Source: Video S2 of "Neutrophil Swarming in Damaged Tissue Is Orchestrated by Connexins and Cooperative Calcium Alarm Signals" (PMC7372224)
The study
The authors wound living, anaesthetised zebrafish larvae about 3 days old, by two-photon laser or mechanically, film neutrophils, and ask how their signalling and migration are coordinated.

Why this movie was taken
It is part of the basic description of neutrophil calcium and of 5-lipoxygenase (5-LO), an enzyme needed to make the attractant LTB4. The file joins several clips from different larvae, so the clock restarts. Clips 1 and 2: neutrophils expressing the calcium sensor GCamp6F (brighter when calcium rises) after a laser wound at the boundary of the caudal hematopoietic tissue and ventral fin; left, intensity colour code; middle and right, the same view in grayscale at high and low brightness; two-photon projections every 30 s. Clip 3: close-ups, with arrows marking selected neutrophils. Clips 4 and 5: GCamp6F (left) and tRFP-tagged 5-LO (right), whose position in the cell is the readout, after a laser wound, then a mechanical fin wound; spinning-disc imaging began 10-15 min after wounding, every 30 s or 1 min; parts in slow motion. Scale bars 25, 50 and, in clips 4 and 5, 15 µm.

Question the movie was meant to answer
How do calcium and 5-LO location behave in neutrophils after wounding, when, and in which cells?

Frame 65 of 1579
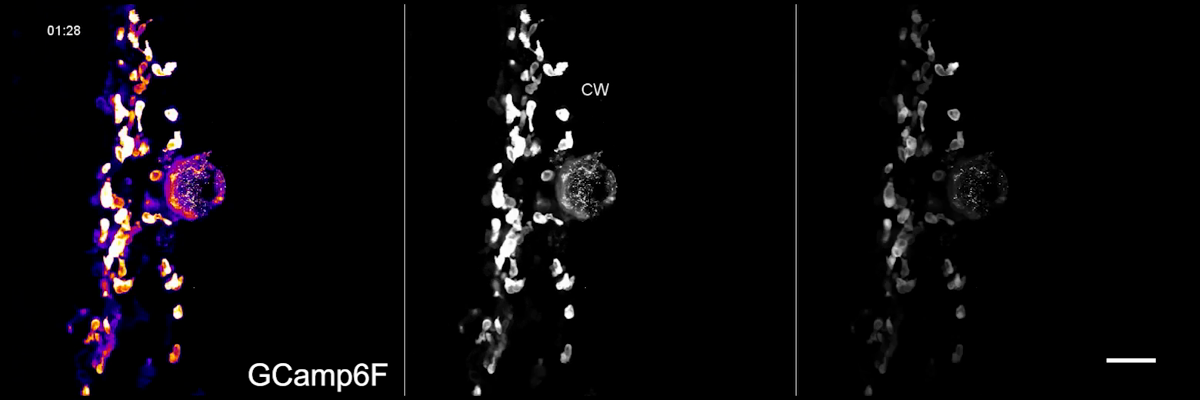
The neutrophils of this larva raise calcium together as the laser wound is made. At 00:00 and 01:06 they are spread dimly through the caudal hematopoietic tissue (CHT), a vascular niche where larval neutrophils develop and are stored, with GCamp6F low everywhere. By 01:28, 22 seconds after the wound target is marked at the boundary with the ventral fin, nearly every neutrophil along the visible tissue is many times brighter. The cells flare where they already sat, so calcium rose in residents and no recruitment has begun.

The authors' label "CW" probably means calcium wave, but a single step cannot show it travelling. Cells beside the damage are not the brightest, so distance alone does not set the response; sensor level and depth may differ. ATP or a mechanical disturbance from ruptured cells could open calcium entry this fast, but neither is reported here. The rounded, speckled area is most likely laser-damaged tissue, its signal autofluorescence or debris.

Calcium matters because, in leukocytes generally, it activates 5-LO and moves it to the nuclear envelope, where synthesis of leukotrienes such as LTB4 starts. The movie asks which neutrophils raise calcium, where and when, and whether 5-LO relocates in them.

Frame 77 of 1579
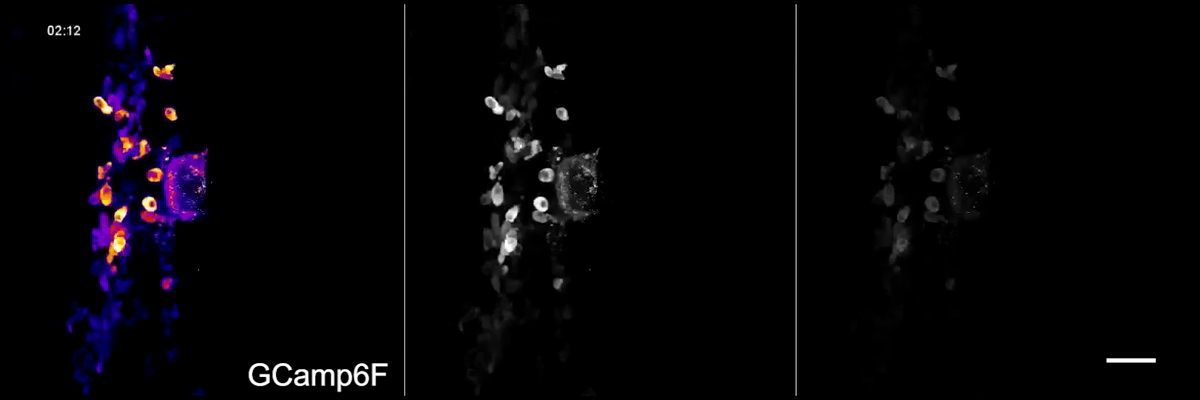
The neutrophils are already clearing the calcium they took up at wounding. From 01:28 to 02:12, in 44 seconds, GCamp6F signal falls by about half overall and almost vanishes at the ends of the column and in much of the outer row. The response fades unevenly: the rounded neutrophil next to the damage keeps its signal, a second one beside it is now bright where only a faint cell was visible before, and several cells in the column level with the wound are still raised, while the elongated cell below has dimmed.

So the early rise is a pulse rather than a lasting state, and cells nearer the wound tend to hold it longer, probably because the stimulus persists there while pumps return calcium to stores and to the outside. The damaged tissue has dimmed too and is now cut off along a straight edge, so a small shift of tissue or imaging may contribute, but a shift alone would not spare cells beside the wound. No cluster has formed.

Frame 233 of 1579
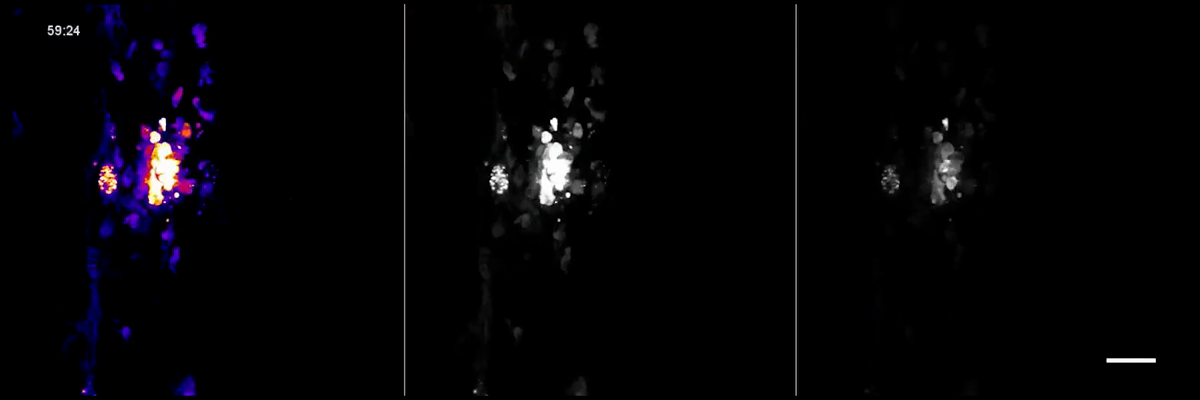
The neutrophils swarm, and high calcium becomes confined to cells at the wound. The early pulse is gone first: by 05:30 all of them are dim, including those beside the damage, apart from two cells that had stayed or flared bright until 04:24. A second, local phase then starts, with one cell flaring at the lower wound edge at 06:36 and another at the upper edge at 07:42. Some cells in the column brighten briefly near 09:54. From 13:12 neutrophils pack round the bright cells, and by 22:00 a compact mass is saturated, as it still is at 35:12. The column thins, consistent with recruitment from it, while cells outside the cluster stay dim. Local high calcium thus starts in a few wound-edge cells and spreads as others join.

Stacked cells add signal in a projection, but a very bright lone cell at the cluster's edge at 50:36 argues for real elevation. Probably, ATP or other signals from damaged cells drive calcium entry, which could promote LTB4 production; 5-LO is not shown here.

A bright arm reaches from the cluster into the damaged fin side at 22:00, dims, and a smooth round body much wider than a neutrophil appears there at 29:42 and again at 35:12 before vanishing, probably a neutrophil ballooning and dying. From about 40:00 the mass turns patchier and looser, so some cells may be lowering calcium, leaving or dying.

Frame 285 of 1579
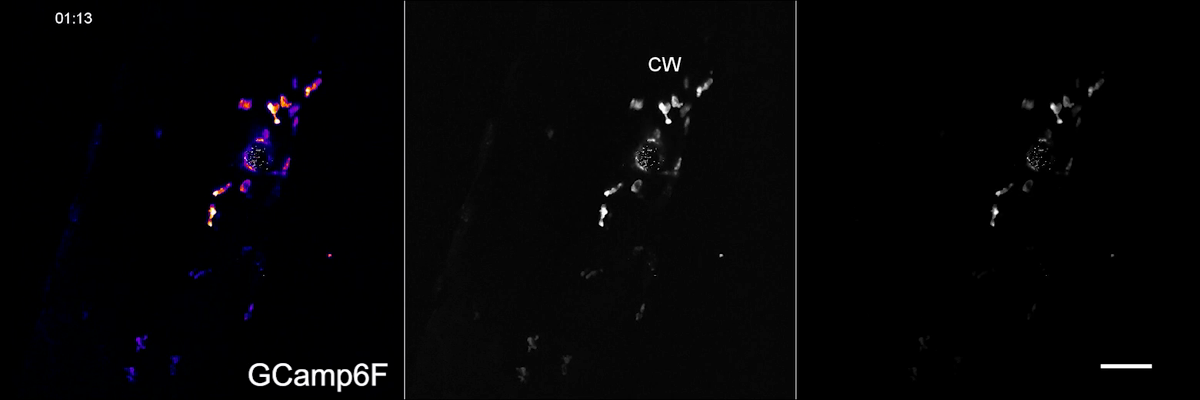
In this second larva, neutrophils near a fresh laser wound have raised calcium together before any recruitment. At 00:00 and 00:36 the GCamp6F signal was low throughout the hematopoietic tissue. By 01:13, cells up to roughly two wound diameters away, on both sides, shine strongly, while those farther down the tissue stay dim. The responders flare almost exactly where they sat before, so calcium rose within resident cells rather than bright cells arriving.

This repeats the first larva's rise within one time step of wounding, but only locally: there, cells along the whole visible tissue flared. Neutrophils are sparser here and the wound is smaller, so a weaker or shorter-range signal is likely. One 37-second step cannot show a wave spreading outward. ATP leaking from ruptured cells could diffuse this far in that time and open calcium entry; membrane stress is an alternative. Cells nearest the wound are not uniformly brightest, so sensitivity or sensor level probably varies.

The speckles appearing at the target support their reading as laser damage.

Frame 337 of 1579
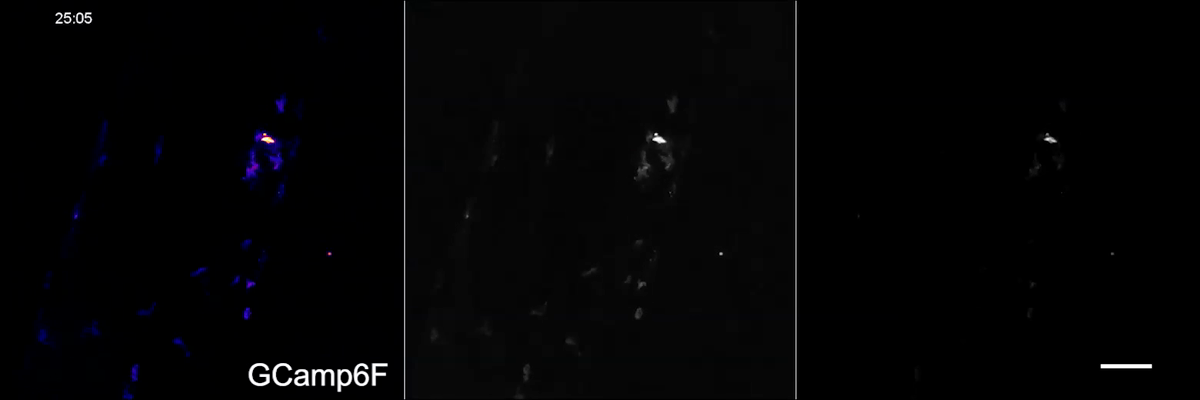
The wound-triggered calcium rise is over within two minutes, and a different signal follows: one neutrophil at the wound edge with strong calcium, around which others gather. By 03:03 nearly all the responders have dimmed while still close to where they flared, so they cleared calcium rather than left. One cell or pair up the tissue fades more slowly.

Through 15:54 the neutrophils stay dim, including elongated cells between the lower tissue and the wound, so migration seems not to need sustained high calcium. At 17:44 a cell at the upper margin flares within one step, and it is still intense at 25:05, when dimmer cells have collected around the rim. Here high calcium precedes clustering, as at the first larva's wound edge, and the gathered cells remain mostly dim, so joining alone is not enough.

This cell may be a pioneer whose lasting calcium supports LTB4 production and recruits the others. It need not be leaking: in another zebrafish study, pioneer neutrophils still excluded a death dye before swarming began (PMC8298094). Touching dead tissue is a likely trigger, but neither that contact nor LTB4 release is shown.

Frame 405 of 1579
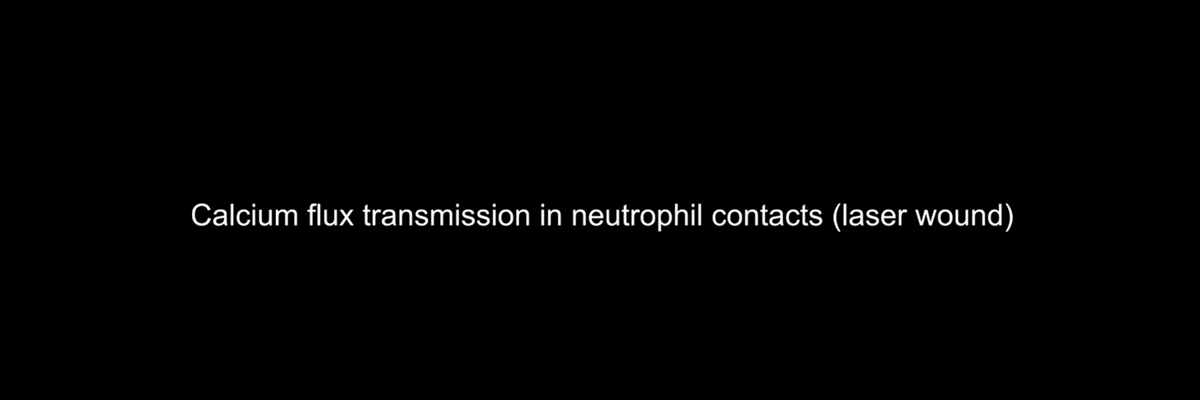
High calcium spreads from the single bright neutrophil to others in the cluster, in separate flares rather than one steady rise. The first new flares come at 26:55, when two more spots light on other parts of the rim; both are dim again at 28:45. By 32:25 the signal at the upper margin has broadened and a second spot has lit lower down, and by 39:46 an arc of raised calcium lines the rim around a dark centre. The lower part dims by 45:16, is strong again from about 50:46, and by 59:57 the cells on both lower sides are saturated. By 65:27 one of those sides has fallen again and the upper focus has shrunk. Neutrophils outside stay dim, including those lingering in the tissue below.

So the gathered cells did raise calcium, but with a delay and only for minutes at a time: joining may permit the rise, while a further local trigger sets its timing. That trigger could be ATP from damaged or dying neighbours, or signals passed at contacts. New arrivals could also add signal, since cells cannot be tracked individually here.

The title now announces "calcium flux transmission in neutrophil contacts", the authors' interpretation, which the close-ups should test.

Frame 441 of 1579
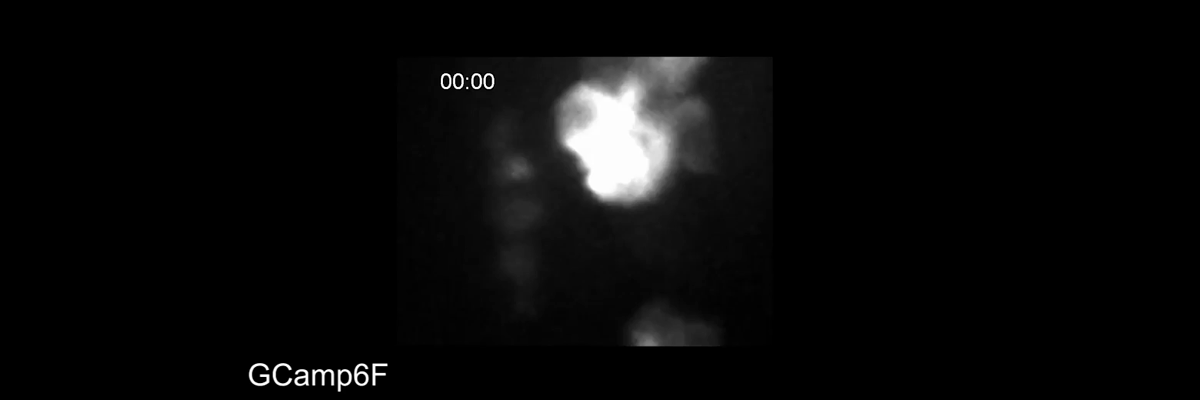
The close-up opens on a small clump of neutrophils already holding very high calcium, while nearby cells do not share it. GCamp6F is saturated through the core, but a rounded body on one flank and the opposite margin are less bright, so the clump probably contains several touching cells at different calcium levels. The flank body's dimmer centre could be a nucleus, from which the sensor is often largely excluded, or a cell with lower calcium overlapped by its neighbours' glare.

Dim neutrophils lie against or very near the clump on its other side, so proximity alone has not raised their calcium, in line with the delayed flares in the second larva. Cells set apart from it are dim too, some barely visible.

This is a starting state: the restarted clock need not mark wounding, and no transmission is shown yet. Passage through contacts would predict that touching neighbours flare before separated ones; freely diffusing ATP could also reach cells across gaps.

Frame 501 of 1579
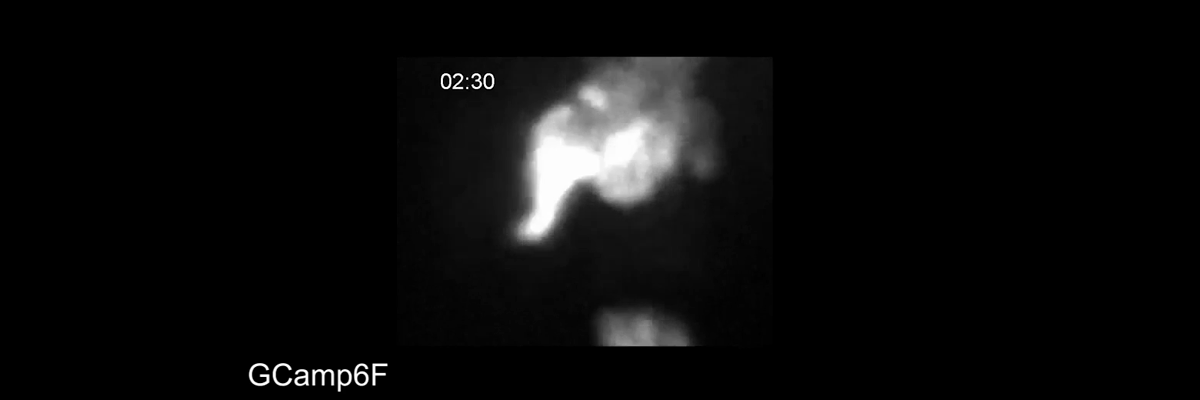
A neutrophil has crawled to the clump while dim and raised its calcium strongly only after reaching it. The cell marked by the authors sits apart at 00:30, meets or nearly meets the clump's edge at 01:30, and at 02:00 lies spread against it, still dim. By 02:30 its GCamp6F signal is saturated right into a narrow rear that points away from the clump, probably the uropod. So touching came first, by at least 30 seconds, and the rise then filled the whole cell within one 30-second step. Because the rear lies clear of other cells, overlap cannot explain the brightness.

Meanwhile the clump's signal fell: the flank cell dimmed within 30 s but stayed in place, so high calcium can be cleared without leaving. The rounded neighbour stays fairly bright, and a brighter patch now faces the newcomer, either its overlapping front or a local rise.

This order fits transmission at contacts, but ATP concentrated close to the clump would do the same. The neighbour on the far side remains much dimmer, so closeness alone still does not suffice.

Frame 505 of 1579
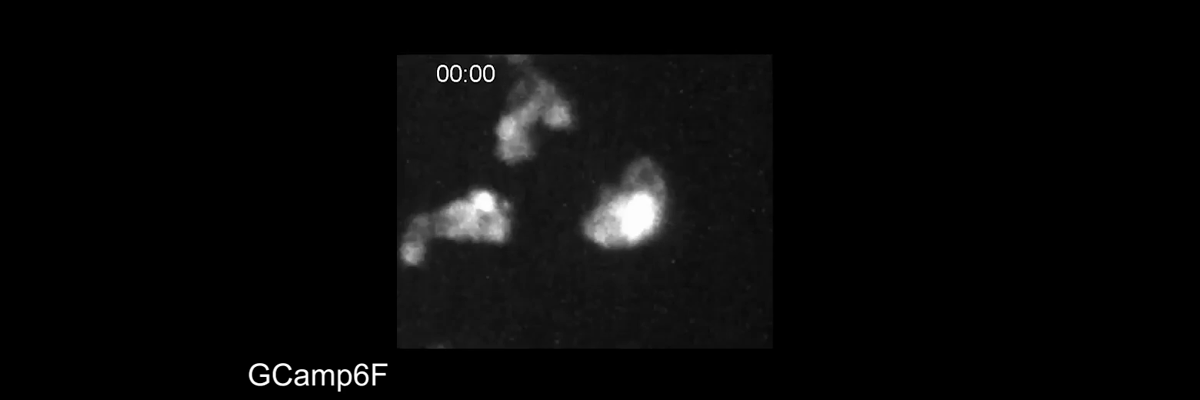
A new close-up begins here, so the newcomer's calcium rise at 02:30 has no follow-up: how long it lasted, or whether it passed on, is not shown. These neutrophils are at an earlier stage, in three separate small groups or single cells rather than a clump, and high calcium is confined to part of one group.

In that group GCamp6F is saturated in one rounded body, while the material pressed against it is much dimmer. One dim lobe has a darker centre, probably a nucleus, which suggests a second neutrophil touching the bright one without sharing its calcium. A single cell that is thicker on one side is the alternative.

Across the gap, an elongated neutrophil has a narrow, knobbed end pointing away from the bright group, probably its uropod, so it may be crawling toward it. Its calcium looks moderate apart from a small bright spot, either a local rise or a thicker fold. If contact matters, this cell should flare on arrival, not while crossing.

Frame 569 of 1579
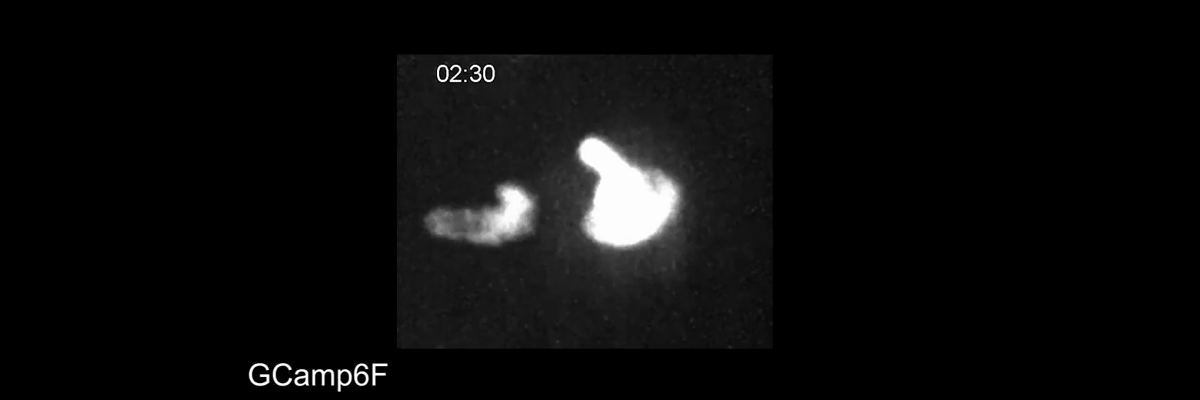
A second arrival repeats the earlier sequence, and here the rise starts where the cells meet. The forked cell marked by the authors stretches one thin arm to just short of the bright group by 01:00, its GCamp6F still modest. It is probably one neutrophil with competing fronts, though two cells are possible. At 01:30 the arm has reached the group: the part lying across the bright cell is saturated, the stretch behind it is only moderate, and the trailing body is still dim. By 02:00 the cell is saturated out to a narrow rear, and at 02:30 that rear, clear of the others, remains so, arguing against overlap alone. Contact to full rise thus takes a minute or less.

The bright neighbour rounded up and broadened its signal before contact, so it may be the source, while the dim lobe against it stayed dim. The lobe's area is saturated from 01:30, then partly dims, suggesting a delayed, brief rise, though the newcomer's front lies over it.

The cell across the gap does not flare fully; only its near end brightens slightly. This favours contact or very short-range ATP over a far-spreading signal.

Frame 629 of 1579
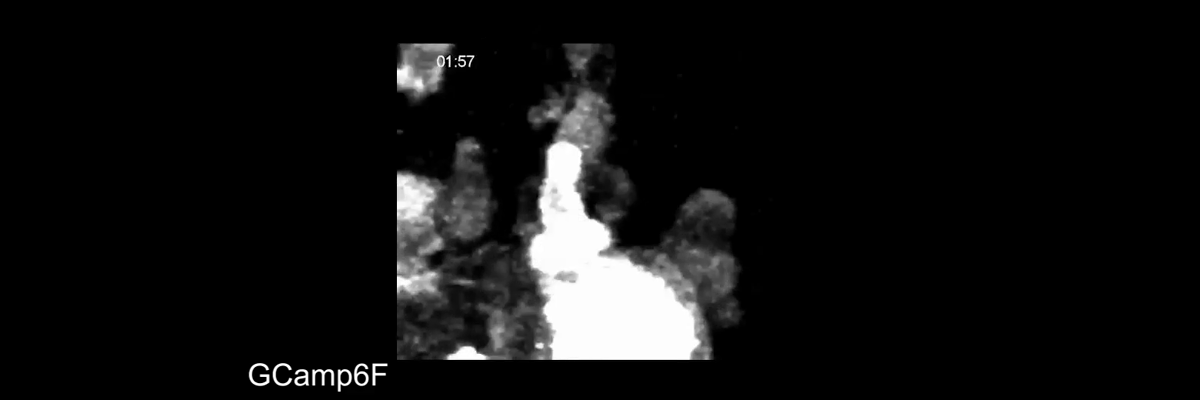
A third newcomer fits the pattern: in a new close-up beside a much larger high-calcium cluster, a neutrophil raises its calcium as it joins. At 00:39 the cell marked by the authors is apart and dim. By 01:18 a thin, probably leading process seems to extend from it toward the cluster, with GCamp6F slightly raised at its tip, while the body stays dim. By 01:57 a saturated cell bridges to the cluster, bright even at its far end, so the rise fills the cell within one 39-second step.

This is probably the marked cell, which overlapped a dimmer one at 01:18; the dim body now behind it would be that companion. Part of the bright base could be a rim cell, since a patch there brightened earlier.

Dim neutrophils flanking the cluster, and one beside the newcomer, do not flare. Diffuse ATP alone would not easily spare them, so contact type, receptor sensitivity or depth may matter. Transmission remains an inference.

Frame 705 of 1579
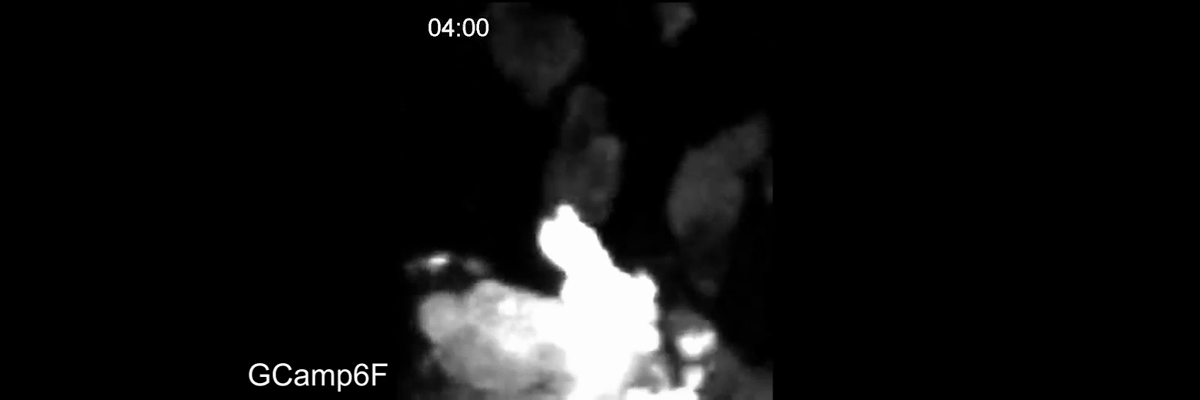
A fourth neutrophil shows the clearest sequence so far: it touches the cluster first and raises its calcium afterward, beginning at the contact side. In this new close-up, a dim cell in a short chain already reaches the cluster with a thin process at 00:30, most likely its leading end. By 01:30 the part next to the cluster is saturated, while the body behind is only slightly brighter. At 02:30 that neck has dimmed and the body holds a moderate signal; at 03:00 the whole cell is saturated, and it stays so through 04:00 as it draws in toward the cluster. Full activation therefore came about two and a half minutes after first touch, with a weaker partial rise on the way.

Entry at the contact followed by release from internal stores could explain this, although the bright neck might belong to a rim cell reaching outward, and the chain's cells overlap. The dim cell behind at 04:00 is probably a follower.

Clustered cells also switch separately: flank cells brighten by 02:00 to 03:00 and fall by 04:00, when much of that side has dimmed. High calcium is therefore passing activity, not a fixed state of membership.

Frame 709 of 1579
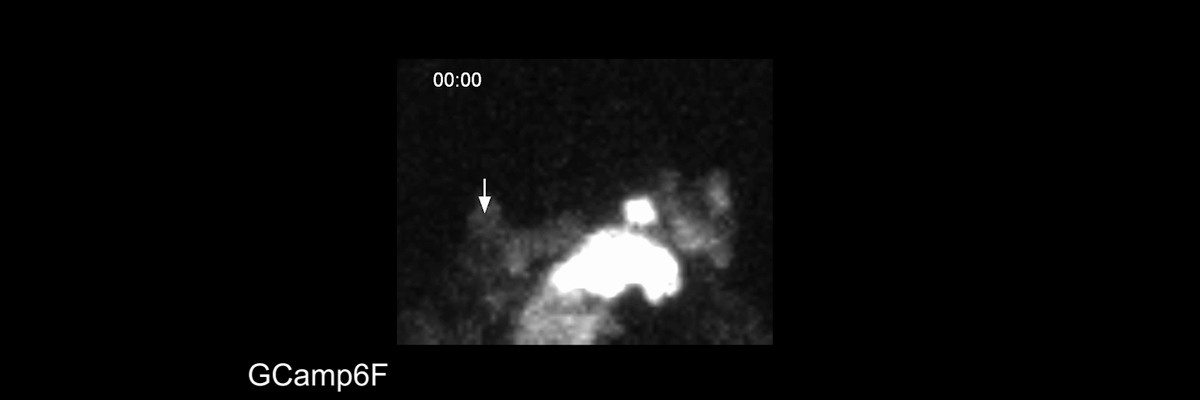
A new close-up starts here, so how long the fourth neutrophil held its calcium after 04:00 is not shown. In this scene high calcium is again confined to one place: an arched, saturated body, either one spread neutrophil or several packed together, with a small, separate bright body just beyond it that could be a cell fragment, a protrusion or the tip of another cell.

The neutrophil marked by the authors is barely above background, so its calcium is low. Faint material lies between it and the bright body, either its own extended front or a second dim neutrophil, so contact may already exist indirectly. A cell beneath the bright body has only moderate GCamp6F signal, and dim ones flank the other side, so neighbours again do not share the high state automatically.

Transmission through contact predicts that the marked cell stays dim until it, or an intervening cell, meets the bright one.

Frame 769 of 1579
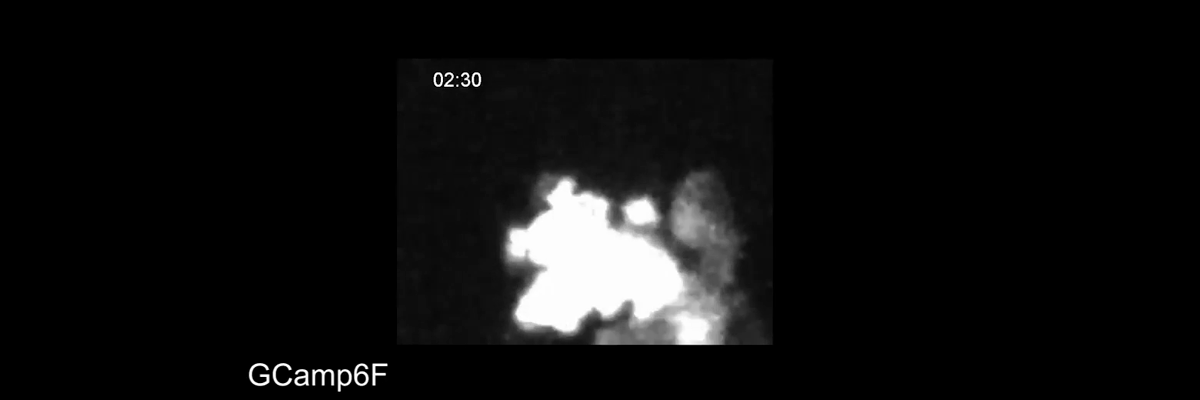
Two neutrophils beside the saturated body raise their calcium within two minutes. By 00:30 the marked cell has moved up against the bright body, still dim apart from a slight rise. At 01:00 and 01:30 its GCamp6F signal is strongest near the junction and weaker around a darker spot, perhaps its nucleus. At 02:00 it is saturated out to its far edge, and it remains so at 02:30. This meets the contact prediction, and the gradient suggests calcium spreading inward from the junction, although glare and overlap blur the boundary.

The cell beneath, touching from the start and only moderate at first, behaves differently: at 00:30 it brightens along one side and at its outer end, not only where it meets the bright body, partly dims by 01:30, and is saturated at 02:00. Contact can therefore precede a full rise by minutes, and the rise need not begin at the junction. A dimmer follower behind the newcomer had largely merged or moved under it by 02:30.

Neutrophils on the opposite flank stay much dimmer, despite lying near the small bright body. That body barely moves and stays saturated, so it is probably a fragment or dying cell. Short-range ATP remains possible.

